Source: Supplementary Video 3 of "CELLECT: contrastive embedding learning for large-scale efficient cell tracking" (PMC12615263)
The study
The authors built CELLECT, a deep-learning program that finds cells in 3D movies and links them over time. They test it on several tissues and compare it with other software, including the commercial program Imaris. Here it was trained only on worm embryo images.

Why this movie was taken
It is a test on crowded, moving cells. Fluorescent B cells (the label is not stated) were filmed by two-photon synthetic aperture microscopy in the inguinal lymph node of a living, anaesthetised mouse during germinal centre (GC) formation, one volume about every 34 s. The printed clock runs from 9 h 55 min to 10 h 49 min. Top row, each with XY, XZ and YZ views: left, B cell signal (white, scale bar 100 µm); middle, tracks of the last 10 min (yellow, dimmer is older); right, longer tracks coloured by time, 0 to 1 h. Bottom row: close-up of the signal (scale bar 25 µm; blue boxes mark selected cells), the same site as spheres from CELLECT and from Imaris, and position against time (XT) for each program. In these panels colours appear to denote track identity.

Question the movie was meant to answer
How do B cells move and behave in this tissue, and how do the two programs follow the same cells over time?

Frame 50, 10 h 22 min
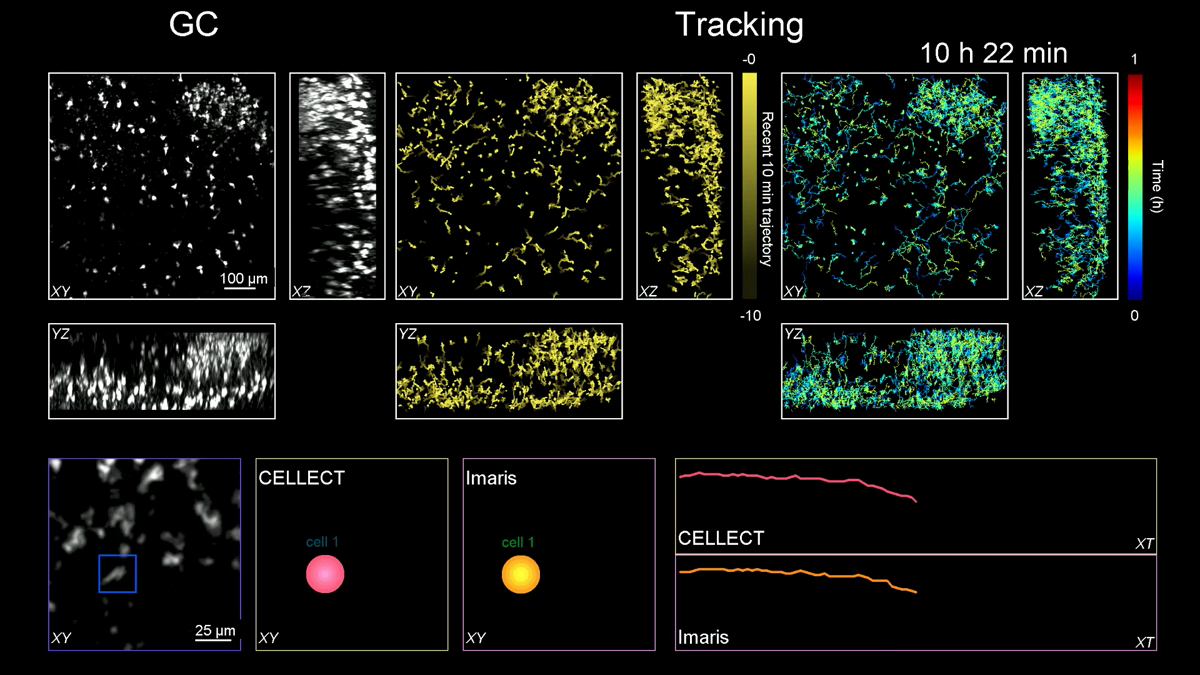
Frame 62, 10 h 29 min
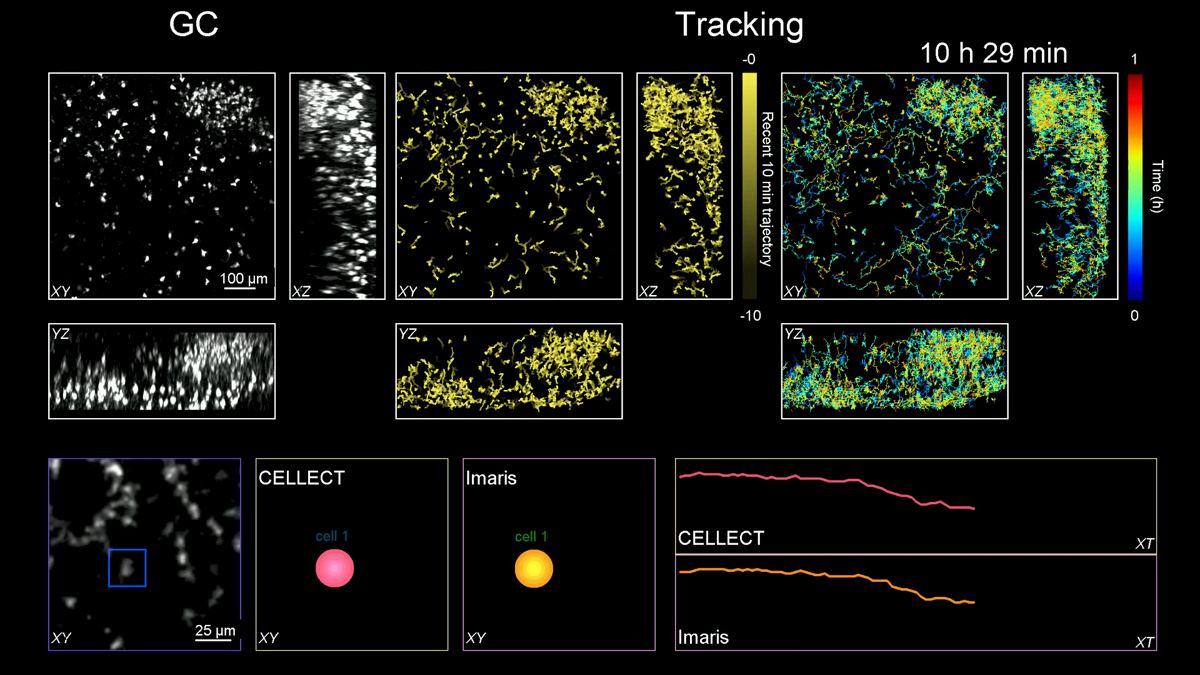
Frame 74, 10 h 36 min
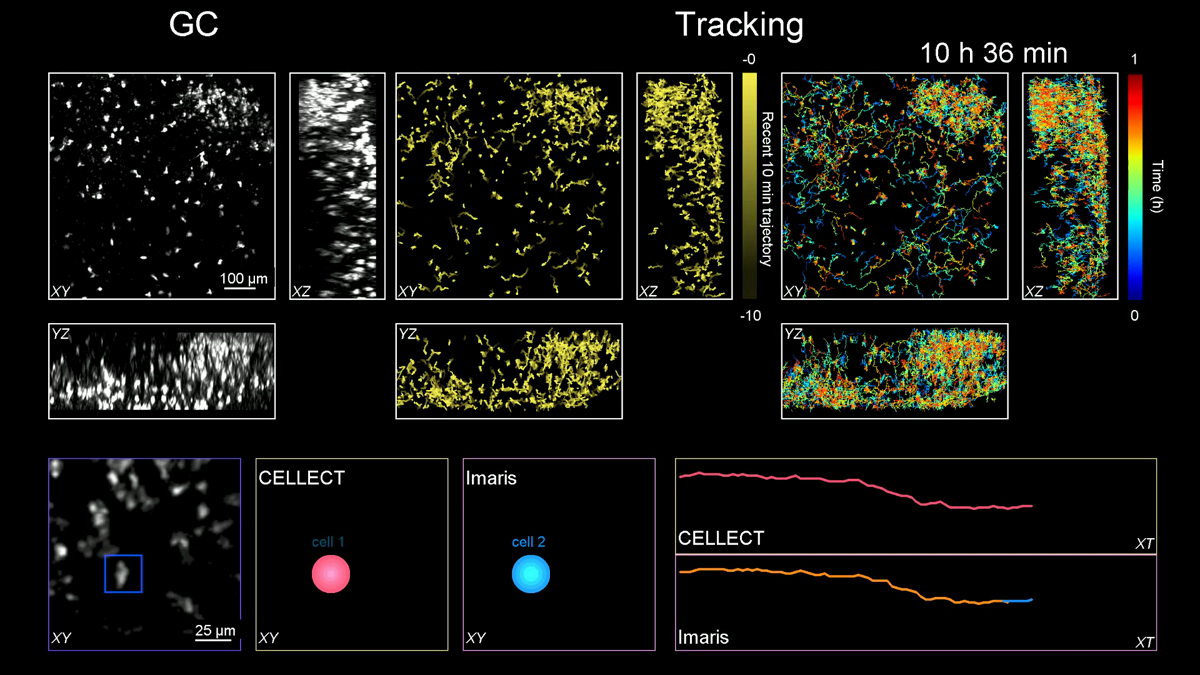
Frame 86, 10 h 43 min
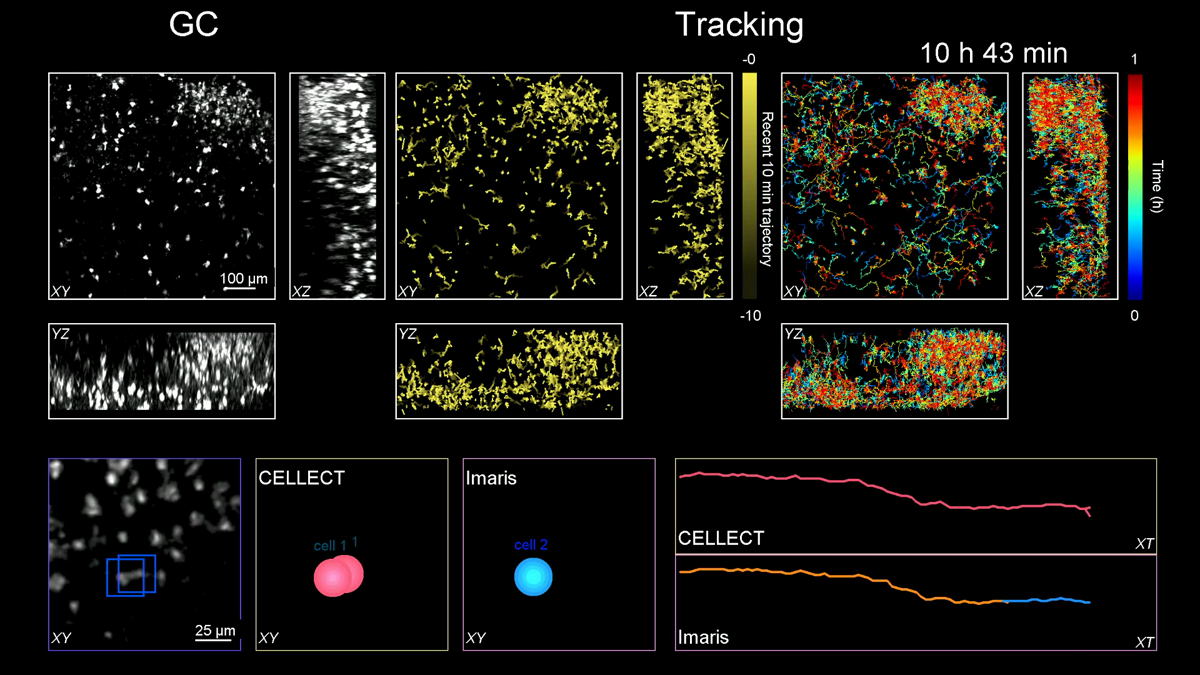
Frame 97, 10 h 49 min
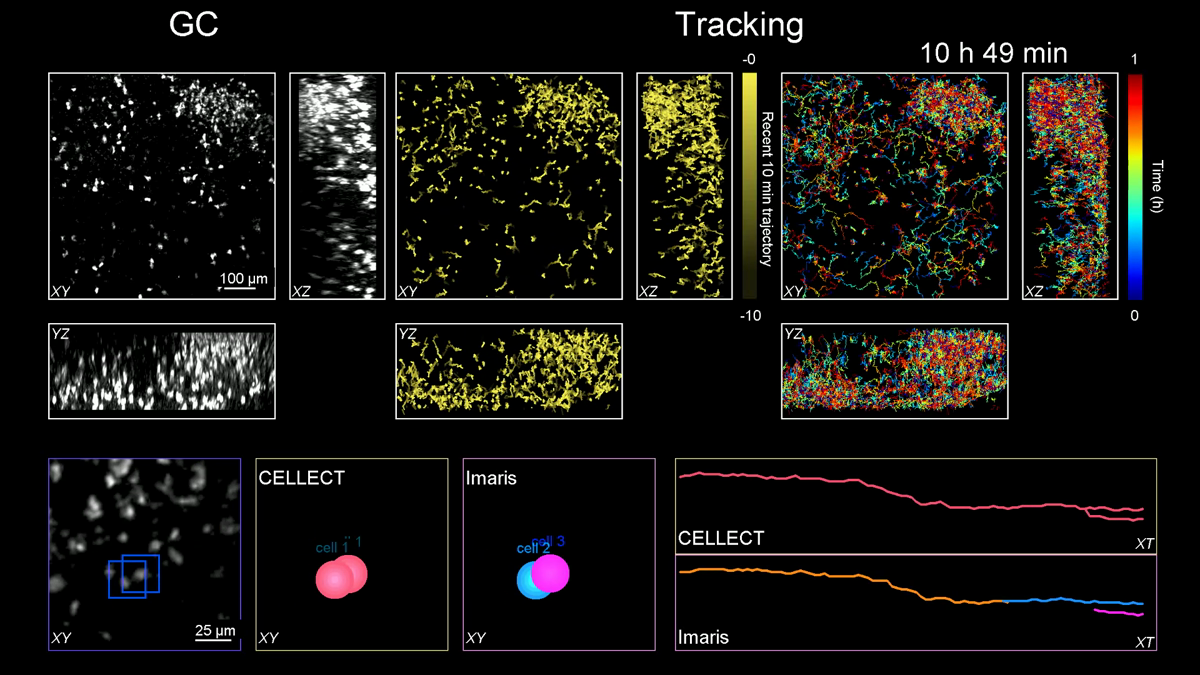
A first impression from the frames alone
The signal budget does not fit a simple division of one cell into two halves. Frames (measured in the notes): summed signal roughly doubles at the first two-lobed stage, falls by no more than about a quarter later, and each final body is about as bright as cell 1 was before 10 h 30 min. Established: cytokinesis shares out an existing cytoplasmic fluorophore, so each daughter should carry about half the mother's signal. Inference: the gain came before the lasting split, which favours a second cell arriving near 10 h 30 min. Cell 1 moving into a brighter plane, or saturation and projection effects, could mimic it. This runs against the shape evidence for division, so the event is more open than the forked track suggests.

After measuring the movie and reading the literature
Brightness cannot tell division from a visiting cell
In one filmed B cell, the near-doubling of light before it split in two is measured from a dim spell of that same cell; its own earlier brightness swings were almost as large, so the light neither contradicts a division nor proves one.

Two limits come first. The test that would decide the matter, depth-corrected 3D intensity, cannot be run on this rendered movie. And all that follows is one event in one movie.

A dividing cell shares out its fluorophore. The first reader saw cell 1 double in brightness before it split and inferred that a second cell had arrived. The rise is real: from 12,600 (frames 50-60) to 23,500 (73-79), x1.86, with no displayed saturation. It is only x1.46 at the first two-lobed stage, however, and the baseline was a dim spell. The same cell stood at 17,500 in frames 38-49; against that the two-lobed stage is x1.06, the peak x1.34 and the compact cell before the split x1.14. Earlier it rose x1.75 with area x1.32 and no forked track (1 of 1 cell). The event is still the largest swing in the trace (x1.95 by the same measure), so it is not fully covered by that control.

At the end the two bodies hold 0.75 and 0.45 of the frame 38-49 signal. Only 1 of 2 matches the dim mother. Relative to the compact object at 78-83 they hold 0.66 and 0.39, sum 1.05. That looks like sharing, but it does not prove division: when I slid the two final bodies to 6 px apart and summed them, I recovered the compact object in area, signal, peak and aspect. A maximum projection would not give the observed peak, but the projection used in the close-up is not stated.

The shape sequence favours division: compact and single-peaked in 77-83, elongated at 84, cleft from 85, peaks 11-13 µm apart. No separate object comes closer than about 8 µm in frames 54-66. Against it stand the two lobes at 65-71, the quick step at 63-66, and the uneven 62:38 share, far from the 8-10% average asymmetry cited for cultured cells. Arrival along depth is untested, since I could not place the close-up in the main views. Depth, orientation or rounding as the cause of the brightness drift is inference; a panel-wide change explains at most a small part.

The paper reports this event as one cell dividing. Fig. 3 and Supp. Fig. 16 show other divisions, and Figs 3 and Supp. 16-18 plot no intensity budget. I put division at about 70% and a visiting cell at about 20%. The budget argument for a second cell is not supported, and it is not refuted either. Little is left as new.

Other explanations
1. A second cell arrives along z near frames 64-66, overlaps, and parts after 84: about 20%. For: x1.5 signal step in 3 frames with matching area gain, two lobes with cleft 0.64, and the summed overlap model fits the compact object. A pasted copy of the cell gives area x1.46 at 4 px and x1.84 at 8 px; measured frames 77-83 are x1.29 of frames 50-60, so a whole second cell would have to overlap almost fully. Against: signal at 65-71 is only x1.06 of frames 38-49; no approaching object is seen in XY (arrival along z is untested).
2. A pinched, migrating cell at 65-71, then true division: part of the best reading; the cause is inferred.
3. Panel-wide gain or display change as the main cause: under 5%.
4. Saturation: none in displayed pixels; clipping before export untested.
5. Overlay bias: tested, small.
6. New fluorophore synthesis, x1.9 in about 11 min: implausible (established knowledge).

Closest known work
Nearest: PMC12615263 (source, opened): same event, reported as a division; differs only in having no intensity budget.
PMC4274116 (opened at passages): daughters of lymphocyte lines selected as about 50% of mother mass; cites 8-10% average asymmetry. Same sharing logic, label-free mass in culture; here the split is 62:38 (50% by their formula), much more uneven.
PMC6446909 (opened at passages): division dyes halve per division in lymphocyte populations by flow cytometry; not single cells in tissue.
PMC5165234 (opened at passages): germinal-centre motility and division modelling; no signal budget in the passages read.
PMC12829991 (not opened): asymmetric partition in cancer cells.
Left as new: nothing biological, only the note that this close-up cannot give a budget.

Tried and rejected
Placing the close-up in the main XY projection to recover depth: best correlation about 0.18, ambiguous. Neighbour controls: only 5 tracks of 15 frames or more, one of them cell 1 itself; of the other 4, smoothed max/min was 1.3-2.1 and 1 of 4 exceeded x1.86, but that one was not checked for merging. Frames 4-5 of cell 1 merge with a neighbour (35k-43k against about 16k): the measure does see a touching second cell. My earlier argument that conservation across the split and the x1.31 area favour division is withdrawn as decisive, because the overlap model fits too. From frame 95 the shape table follows one body only and was not used there.

